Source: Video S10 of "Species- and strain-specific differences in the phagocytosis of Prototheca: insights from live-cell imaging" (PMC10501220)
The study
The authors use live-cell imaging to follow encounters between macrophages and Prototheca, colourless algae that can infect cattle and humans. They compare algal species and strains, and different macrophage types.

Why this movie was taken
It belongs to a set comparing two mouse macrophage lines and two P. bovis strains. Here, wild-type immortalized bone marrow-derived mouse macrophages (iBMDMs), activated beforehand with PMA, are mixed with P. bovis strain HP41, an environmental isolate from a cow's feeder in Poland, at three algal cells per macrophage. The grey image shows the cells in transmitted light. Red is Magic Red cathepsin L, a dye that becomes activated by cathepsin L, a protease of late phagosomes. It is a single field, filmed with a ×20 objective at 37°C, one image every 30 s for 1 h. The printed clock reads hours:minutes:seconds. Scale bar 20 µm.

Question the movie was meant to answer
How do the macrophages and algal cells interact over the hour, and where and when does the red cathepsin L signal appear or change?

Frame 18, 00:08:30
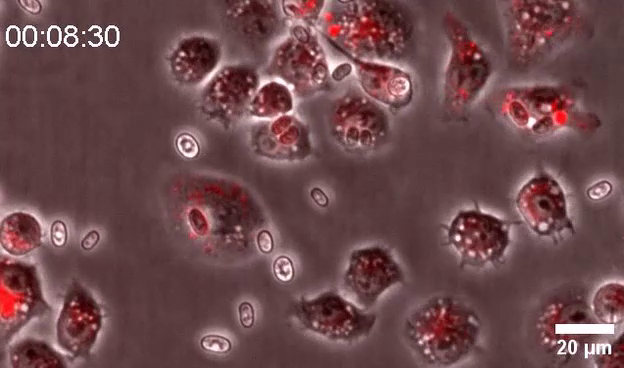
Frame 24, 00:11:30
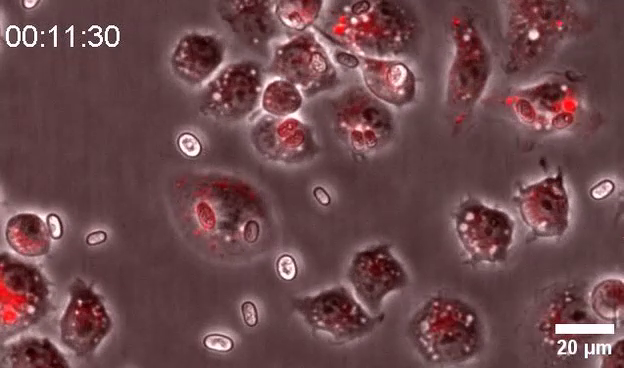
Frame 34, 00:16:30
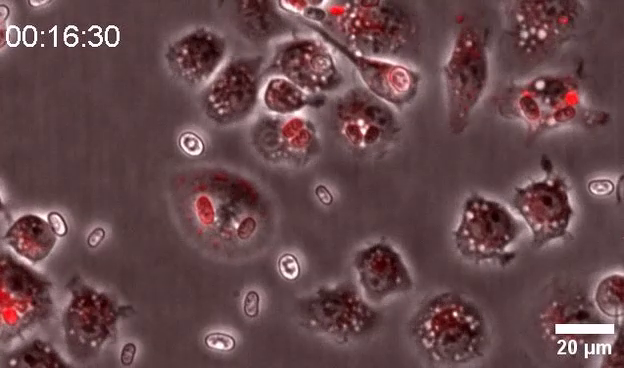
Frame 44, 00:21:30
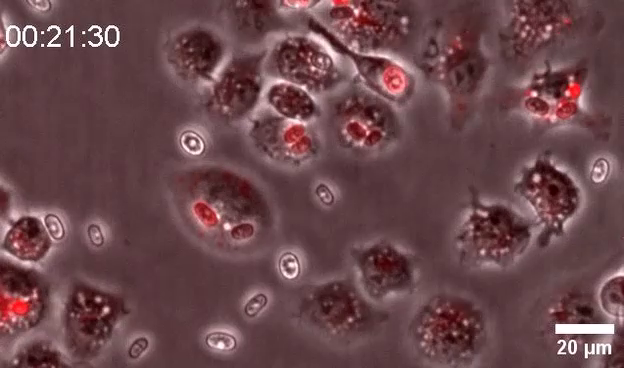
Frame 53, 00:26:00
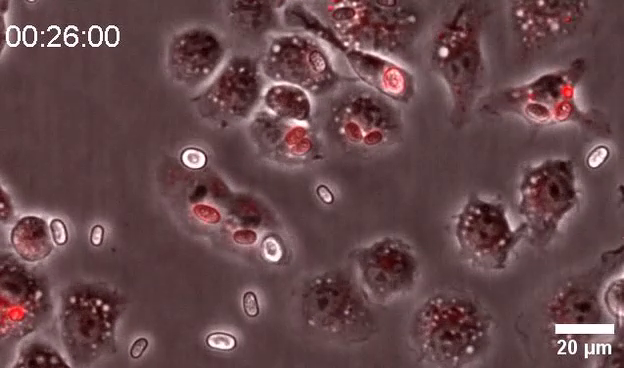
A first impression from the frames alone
An alga stays unlabelled for about 23 minutes, then gains its rim after it changes orientation or focal level. Seen: this alga is drawn in around 00:07:30. It looks like a pale concentric circle, as if end-on, through about 00:22:00 and is hard to make out at 00:24:00-00:25:30 while cathepsin L-positive vesicles crowd the site. From 00:26:00 it is a sharp, side-on oval, and a complete rim follows by about 00:31:00. Neighbours usually label within three to six minutes. Inference: the alga may have lain on top of the cell or in an open cup, and the turn could mark true internalization; alternatively, the phagosome was arrested and then released. A focus shift at 00:26:00 could exaggerate the change in shape.

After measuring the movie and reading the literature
One swallowed alga is labelled unusually late
One alga taken up by a macrophage gained its own red enzyme signal only after about 20 minutes, later than the other six measured in this film, but its sudden sharpening beforehand is the microscope being refocused.

The test that would settle the mechanism, whether the alga was sealed inside the macrophage during its wait, cannot be run on this single-plane movie. What follows is one alga.

The alga reaches an upper-cluster macrophage side-on. A dark ruffle passes over it at frame 15, its outside-type halo fades, and by frame 20 it has moved inward about 7-8 µm. This looks like ordinary engulfment, but an open cup is not excluded.

Its red cathepsin L signal is late. Red inside the alga, relative to neighbouring cytoplasm, stays near or below zero until frame 57, then climbs steadily; three sizes of measuring region place sustained onset at frames 59-61, or 20.5-21.5 minutes after apparent uptake. Among seven algae measured, only three gave clean delays: this one, the tapered-cell alga at 8.5-10 minutes and a lower-left alga at 2-2.5. Three others were contaminated by red vesicles or neighbours, and the measure missed one that the eye sees reddening. So the alga is the slowest measured, at about twice the next clean case, but the first reader's three-to-six-minute norm is not established.

The proposed cue fails. At frame 53 the whole image is refocused: sharpness jumps from 203 to 256, free algae brighten, and the tapered-cell alga changes from dotted and concentric to crisp at once. The alga had been an oval at uptake and had turned gradually over frames 44-50, before the refocus. Red shows only a few grey levels of change at frame 53 and rises several frames later. A link between the earlier, gradual roll and the red is not excluded: contrast recovers from its dip at about that time.

The best-supported account is slow maturation in the tail of the normal spread, with focus exaggerating the change in shape. Late sealing is the main rival. One large alga in S9 also reddened late, at about 16-18 minutes, but it lay at the margin and may not have been fully enclosed at first, so it fits either account. The other three movies opened were only surveyed.

The source paper gives a mean of about 6-7 minutes and, by its legend, plots the distribution in Fig. S2e, whose time bins could not be read; the falling bars suggest very late cases are few. It does not describe this alga in the passages read. Individual fungal phagosome timings have been plotted before (PMC4324242). What remains is one late example and a caution that refocusing at frames 24 and 53 changes how algae look.

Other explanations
1. Late or incomplete sealing, alga on top or in an open cup (about 20%). For: edge position; the roll at 44-50 precedes the red by about 4-8 min, close to a normal delay; the S9 late alga also sits at the margin and may not have been fully enclosed; open Candida phagosomes do not concentrate an acidotropic dye. Against: ruffle, loss of outside halo, inward movement by 20. Deciding test (z-stack or impermeant dye) not available.
2. Sealed phagosome truly stalled, then released (about 10%). For: negative contrast for 33-48, then a sustained rise. Against: nothing separates a stall from slow delivery; contrast is near zero at 26-32 and 49-57, not a clean plateau. Rab test not available.
3. Focus or coarse red hid an earlier rim (about 5%). For: the alga is out of focus for about 25-52, the red is blocky, and the measure missed a visible label on 1 of 7 algae. Against: the tapered-cell alga's red was plain in the same blurred frames, +54 to +69 at 40-44, and restoring focus gave no large jump.

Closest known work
Nearest: PMC10501220 (passages and figures opened): same movie and same delay measure, pooled; what is left is only the description of this one late alga and of the refocus. PMC4324242 (passages opened): live imaging of Candida in macrophages with times for individual phagosomes plotted (LTR, Rab5, Rab7) and delay by live fungi; different organism, cathepsin B by flow, no roll. PMC5897098 (passages opened): unsealed Candida hyphal phagosomes gain lysosomal markers but do not concentrate an acid dye; differs in particle size and dye. PMC2699028 (search opening only): times internalization, acidification and fusion separately for beads in epithelial cells; not opened.

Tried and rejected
Turn at 00:26:00: rejected, field-wide refocus. Red step from refocus: not seen beyond a few grey levels. Frame-to-frame change within the alga's crop at 52-53 (18.2) is no larger than its neighbours (12-18), so that test did not single out the refocus for this alga, though free algae and whole field peak there. A common automatic delay for 7 algae: only 3 clean, 3 contaminated, 1 missed. Global red shifts (median 25 to 33 over frames 58-61) handled by local contrast. Fig. S2 bin labels unreadable. S9 after frame 78: no red, unusable.

